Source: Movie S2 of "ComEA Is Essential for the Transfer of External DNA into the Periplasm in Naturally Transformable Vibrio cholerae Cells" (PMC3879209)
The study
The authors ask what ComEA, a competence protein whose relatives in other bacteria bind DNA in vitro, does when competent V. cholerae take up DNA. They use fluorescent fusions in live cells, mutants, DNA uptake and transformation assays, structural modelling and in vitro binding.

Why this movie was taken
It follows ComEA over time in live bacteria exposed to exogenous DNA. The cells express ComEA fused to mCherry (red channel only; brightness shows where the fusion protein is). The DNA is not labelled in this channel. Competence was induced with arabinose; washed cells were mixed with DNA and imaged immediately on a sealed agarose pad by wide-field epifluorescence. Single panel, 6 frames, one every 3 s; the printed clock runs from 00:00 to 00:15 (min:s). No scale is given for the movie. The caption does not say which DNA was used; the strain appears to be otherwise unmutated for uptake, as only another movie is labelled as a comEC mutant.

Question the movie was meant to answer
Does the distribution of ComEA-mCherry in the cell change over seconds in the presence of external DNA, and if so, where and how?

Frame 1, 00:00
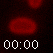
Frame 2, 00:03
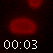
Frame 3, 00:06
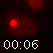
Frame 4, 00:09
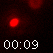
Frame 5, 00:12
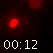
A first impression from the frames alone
One site collects nearly the entire mobile ComEA pool within about six seconds. Frames: ComEA-mCherry is spread around the envelope at 00:03, about half remains at the far pole at 00:06 (notes' bleaching-corrected estimate), and little above background at 00:09, while one focus becomes intense. The neighbour stays diffuse, so general bleaching or defocus is not enough. Knowledge: mCherry matures far too slowly for new synthesis, and an unanchored periplasmic protein can cross a cell in seconds. Inference: nearly all ComEA is mobile, and a single sink has more binding capacity than the cell's visible supply. Such depletion could limit a second uptake event until the pool recovers. Not shown: that DNA is the sink.

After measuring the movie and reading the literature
One spot drains the cell's ComEA in seconds
In one cholera bacterium exposed to DNA, a fluorescent DNA-binding protein spread all round the cell gathered into a single spot within about six seconds, leaving no measurable free protein; of four such events filmed in three cells, two left almost none and two left a quarter to two fifths.

What cannot be tested here comes first: DNA is not visible, the focus is saturated, no movie lacks DNA, and no cell is challenged again while empty. So the cause and the consequence are inferred; only the redistribution is seen.

ComEA is a soluble DNA-binding protein of the V. cholerae periplasm. In Movie S2 it outlines the cell at 00:03, a spot near one pole is intensely bright at 00:06, and the outline has gone at 00:09. Comparing light inside the cell with light outside at equal distance from the spot cancels glare: the far half falls from 81 to 37.5 to 1.0 +/- 1.1 grey levels. The faint residue seen by eye is glare. The neighbour only fades slowly.

Gathering into one region occurs in 4 of 4 events across three movies and three cells. The same corrected measure leaves 0% within error in S2, 7% in S4's first event, 24% in S3 and 39% in S4's second. Near-total emptying is thus 2 of 4, with the caveat that two-minute sampling may miss the lowest point. The six-second timing rests on one cell.

Did the protein move, or was light lost? With the clipped peak restored by fitting, the total is 0.82-1.04 of its starting value, but other reasonable backgrounds and peaks give 0.70-1.16. The bleaching-corrected sum drifts upward and the last raw frame falls. Loss is not needed, and up to about 30% is not excluded.

The speed is ordinary: the paper's photobleaching shows ComEA mixing between poles in seconds, and a simple model needs about 1.6-3.6 um2/s with an assumed cell size. The half-drained profile is flatter than that model predicts, by 1-2 standard errors, so binding may also limit. That DNA is the sink comes from the paper's other cells: foci need DNA, co-localise with it, and fail in binding mutants.

Of the interpretation, high mobility is supported. 'More capacity than supply' is inferred for S2 and does not hold as a rule. Limitation of a second uptake is untested.

The paper reports the large focus and its dispersal, and Fig 6A plots this cell only to the half-emptied frame. Gonococcal work already shows that ComE dose limits periplasmic DNA. Two possibly closer papers could not be read.

Verdict: real and largely explained. What is new is a set of residual free-pool values from four events.

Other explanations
1. Bleaching, defocus or drift (under 2%): between 00:03 and 00:09 the neighbour falls about 9-15% while the cell's free signal falls from 81 to 1.
2. Display rescaling hiding residual signal (under 5%): the neighbour has no step, and the residue was tested far below saturation.
3. Leakage, lysis or proteolysis as the main cause (about 5%): best-fit sums are 0.82-1.04 of the starting value, but a loss of up to 30% is allowed. In S3 and S4, protein in unsaturated later frames is about 84% and 91% of the pre-event total (79.1k to 66.1k; 45.5k to 41.5k); there is no neighbour to correct for bleaching, and new synthesis could mask loss.
4. Aggregation not templated by DNA (about 7%): variant N43I/N45A aggregates without DNA, wild type does not, and clusters dissolve.
5. Refinement: capture limited by DNA entry or binding, not diffusion (about 40%, cannot tell): the flat profile leans this way by 1-2 standard errors.

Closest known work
Nearest opened: PMC3879209 (source) for the event itself, same cell and redistribution; and PMC3999279 (gonococcal ComE; passages opened) for the limit: ComE-mCherry goes from uniform to DNA foci, ComE dose sets periplasmic capacity, the periplasm saturates in minutes, and the authors call ComE concentration limiting. Differs: species, ComE imaged as stills after 15 min, no seconds-scale emptying. 
Left as new: only the number for the free pool after a single event (zero within error in S2; 7%, 24%, 39% in the other three).
PMC8262900 (passages opened): says Vibrio and Neisseria ComEA diffuses to the uptake site and 'concentrates dramatically', unlike anchored B. subtilis ComEA. 
PMC10046745 (passages opened): attributes the gonococcal limit to finite ComE; Campylobacter uptake is finite yet hardly needs ComE. 
PMC13168374 (Geobacillus; search extract only, not opened): ComEA condenses DNA when sparse. 
PMC4147865 (Vibrio follow-up): not in the collection. Hepp and Maier 2016: not found. Either may be closer.

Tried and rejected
A 17-20% immobile or unbound fraction at the far pole: rejected as glare. Light loss from the clipped sum in a small mask (48.3k to 35.1k): not required once mask and clipping are corrected, but my earlier statement that the total is conserved to 10-15% was too strong; a sensitivity test gives 0.70-1.16. Complete emptying as a general rule: rejected, 2 of 4 events. Diffusion-limited versus binding-limited capture: undecided. Strict conservation in S3/S4: not usable, since S4 total later rises from about 42k to 64k by 24:00 and S3 clipped total falls from 79k to 58k at the event. Block of a second uptake: not testable.

